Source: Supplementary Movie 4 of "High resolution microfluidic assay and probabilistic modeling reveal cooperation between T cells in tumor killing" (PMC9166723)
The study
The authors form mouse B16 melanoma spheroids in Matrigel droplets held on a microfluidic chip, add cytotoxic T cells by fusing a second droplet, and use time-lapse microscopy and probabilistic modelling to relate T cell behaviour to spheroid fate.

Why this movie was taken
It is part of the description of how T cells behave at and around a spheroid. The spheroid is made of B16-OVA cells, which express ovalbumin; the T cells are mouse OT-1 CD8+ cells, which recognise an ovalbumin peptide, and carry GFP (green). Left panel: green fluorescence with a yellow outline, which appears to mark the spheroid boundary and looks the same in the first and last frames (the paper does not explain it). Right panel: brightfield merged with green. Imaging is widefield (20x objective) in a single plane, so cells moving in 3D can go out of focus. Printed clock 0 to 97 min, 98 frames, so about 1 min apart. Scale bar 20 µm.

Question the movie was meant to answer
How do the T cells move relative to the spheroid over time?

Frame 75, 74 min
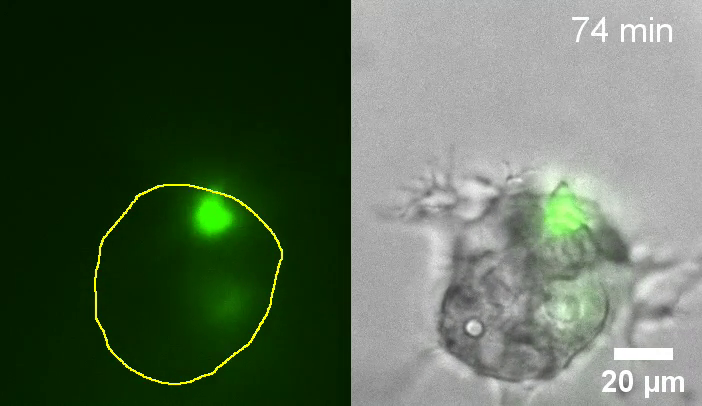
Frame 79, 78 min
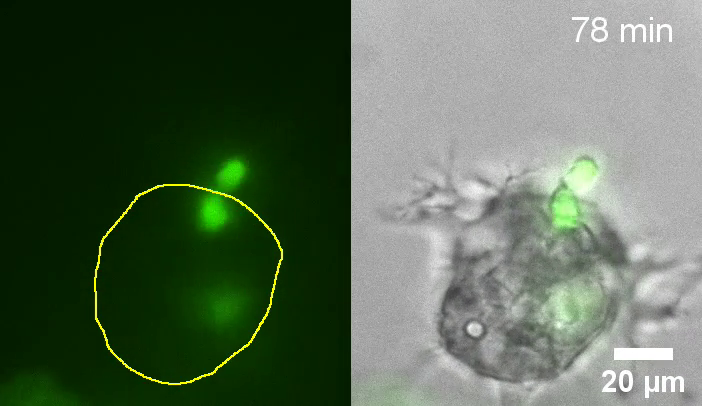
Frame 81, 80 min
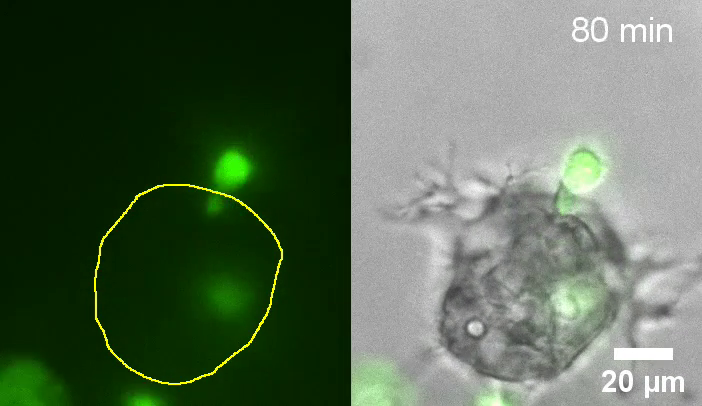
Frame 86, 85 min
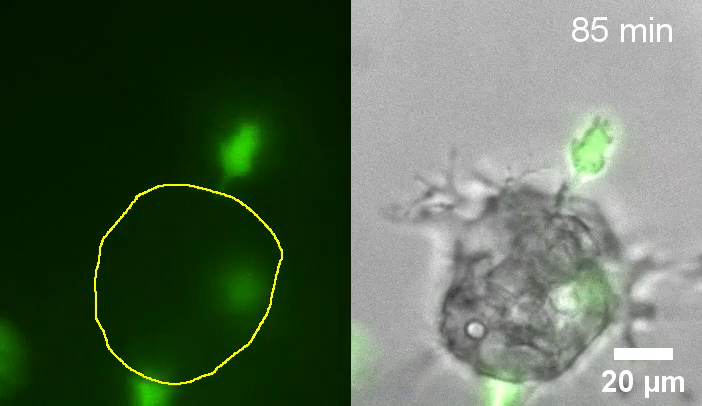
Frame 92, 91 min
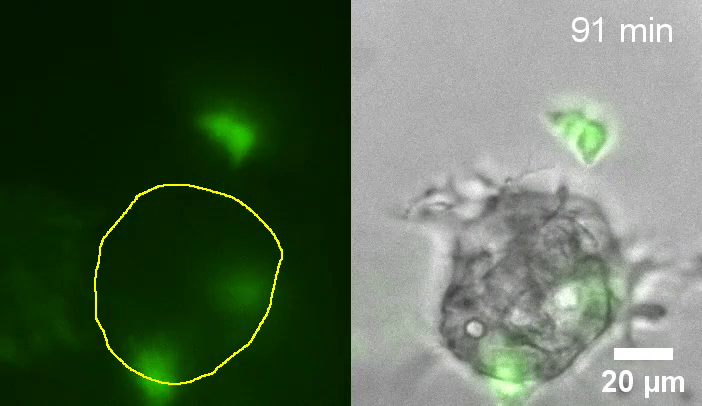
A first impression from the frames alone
Exit by emptying through a narrow waist. Seen: a thin GFP process is outside at 76-77 min. At 78 min the cell is two lobes joined by a waist at the margin, and by 80 min nearly all the signal is outside with a short tail within, while the leading tip advances little. Known: T cells crossing endothelium use myosin IIA to squeeze the nucleus through. Inference: the spheroid edge acts as a comparable barrier, here crossed from tumour to gel, and the waist argues that the cell was enclosed at least locally rather than simply resting above the spheroid. This is the clearest mechanical event in the movie.

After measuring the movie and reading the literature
T cell leaves a tumour ball through a waist
In one exit of one T cell from a small tumour ball, the cell pokes out a thin process, briefly becomes two lobes and pours across in about three minutes, but by eye it makes a similar dumbbell minutes later in the gel, so the waist alone does not show that the tumour edge is a special barrier.

This rests on one exit of one T cell. What would decide it, a z-stack, a nuclear or myosin marker, inhibition, or more exits, is not available. The one proposed test that could be run, conservation of green signal, failed: the total falls 31% from frame 77 to 82, and by more in truth because the inside frames are saturated.

The order of events is real. A green T cell within the outline of a melanoma spheroid puts out a thin process at 75-77 min, is two-lobed at 78-79 min, and is mostly outside by 80 min with a tail still inside. The outside share goes from 0.15 to 0.85 between frames 78 and 81, and no bright cell stays behind, so two parting cells are unlikely.

The waist is less sharp than first described. In the left panel it falls on the painted outline. The unpainted merge still shows two joined lobes with a dip that stays within about 2 um over three frames, but its width is about 7.5-10 um against 8-12 um in the lobes. The tip pauses for one step; overall it advances about 2.6 um/min.

Is the edge a barrier like endothelium? Brightfield offers some support for local cover. A spike stands near the exit point from the first frame. Later, dark lines spread like a tent over the T cell and are replaced by a single rod after it leaves, with the tail lying along it. But the tent may be the T cell's own outline.

The main counter-evidence comes from the same cell. At frames 88-89 both lobes and a sharp brightfield waist lie in the gel beyond the outline. This was judged by eye: my automatic test did not detect it, while it did detect the edge waist, and the tail tip still points to the spike. It therefore weakens, but does not rule out, a special edge. CD8 T cells in 3D matrix are known to cycle through large shape changes (PMC9090490). Myosin-driven nuclear squeezing, shown at endothelium (PMC3777879), is untested here.

The paper reports that T cells leave and measures how often, without describing the shape of leaving in the parts read; Figs 1 and 4-6 were not opened. No other movie gives a clear second case. What remains is the shape sequence of one, probably ordinary, amoeboid exit: a new case of a known kind. Confocal stacks with membrane-labelled tumour cells and a T cell nuclear marker would settle whether there was a roof.

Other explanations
1. Exit from a covered pocket under the surface, through an opening at the spike: about 20%. For: tent lines, near-stationary dip, single rod afterwards. Against: one plane cannot show a roof; the lines may be the T cell's own edge.
2. Spheroid edge as a restrictive barrier, with diapedesis-like squeezing: about 15%. For: thin process first, dip near-stationary and deeper in GFP than the free-gel one. Against: dip modest in width, transit about 3 min, lobed shape recurs in gel by eye; nucleus and myosin unlabelled.
3. Optical or display effect making the waist: about 3% for the whole, though it contributes. For: dip overlaps the line, saturation, signal loss. Against: unpainted merge and brightfield show two lobes.
4. Two cells separating: about 2%. For: total signal is not conserved. Against: signal is continuous and no bright cell remains inside.

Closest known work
PMC9166723 (source, opened): same event reported as leaving; shape not described in the parts read.
PMC3777879 (opened by passages), the nearest for mechanism: activated T cells send protrusions and much cytoplasm through endothelium, then need myosin IIA to bring the nucleus through. Same: front first, body later. Differs: endothelial barrier, nucleus and myosin labelled, entry rather than exit from a tumour.
PMC9090490 (opened by passages): CD8 T cells in 3D matrix show shape cycles of about 100 s, front-widening with uropod retraction, then forward extension. Same: large shape changes without a tumour. Differs: the passages read do not describe a fixed waist.
PMC5810271 (search result only): T cells crawl beneath endothelium; possible analogue of a covered pocket.
PMC10605924 (search result only): cancer-cell spheroids breach a basement membrane with long protrusions; different cell type.
Left as new: the shape sequence of one exit from a tumour spheroid.

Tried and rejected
Integrated GFP as a conservation test: signal fell 31%, with saturation and possible focus or depth change, so it cannot separate the rivals. Left-panel waist width: the painted outline hides the critical 2-3 um, so the merge panel was used. Automatic area/waist test: flagged frames 79-80 (0.55, 0.63) but not the dumbbell seen by eye at 88-89 (0.94, 0.99), so the free-gel control rests on brightfield by eye and the test's negatives do not count; it also gave a false flag at frame 71, apparently by merging with the second cell. Mirror-image waist on arrival in Movie 2: none obvious in 2 arrivals, every second frame, by eye.

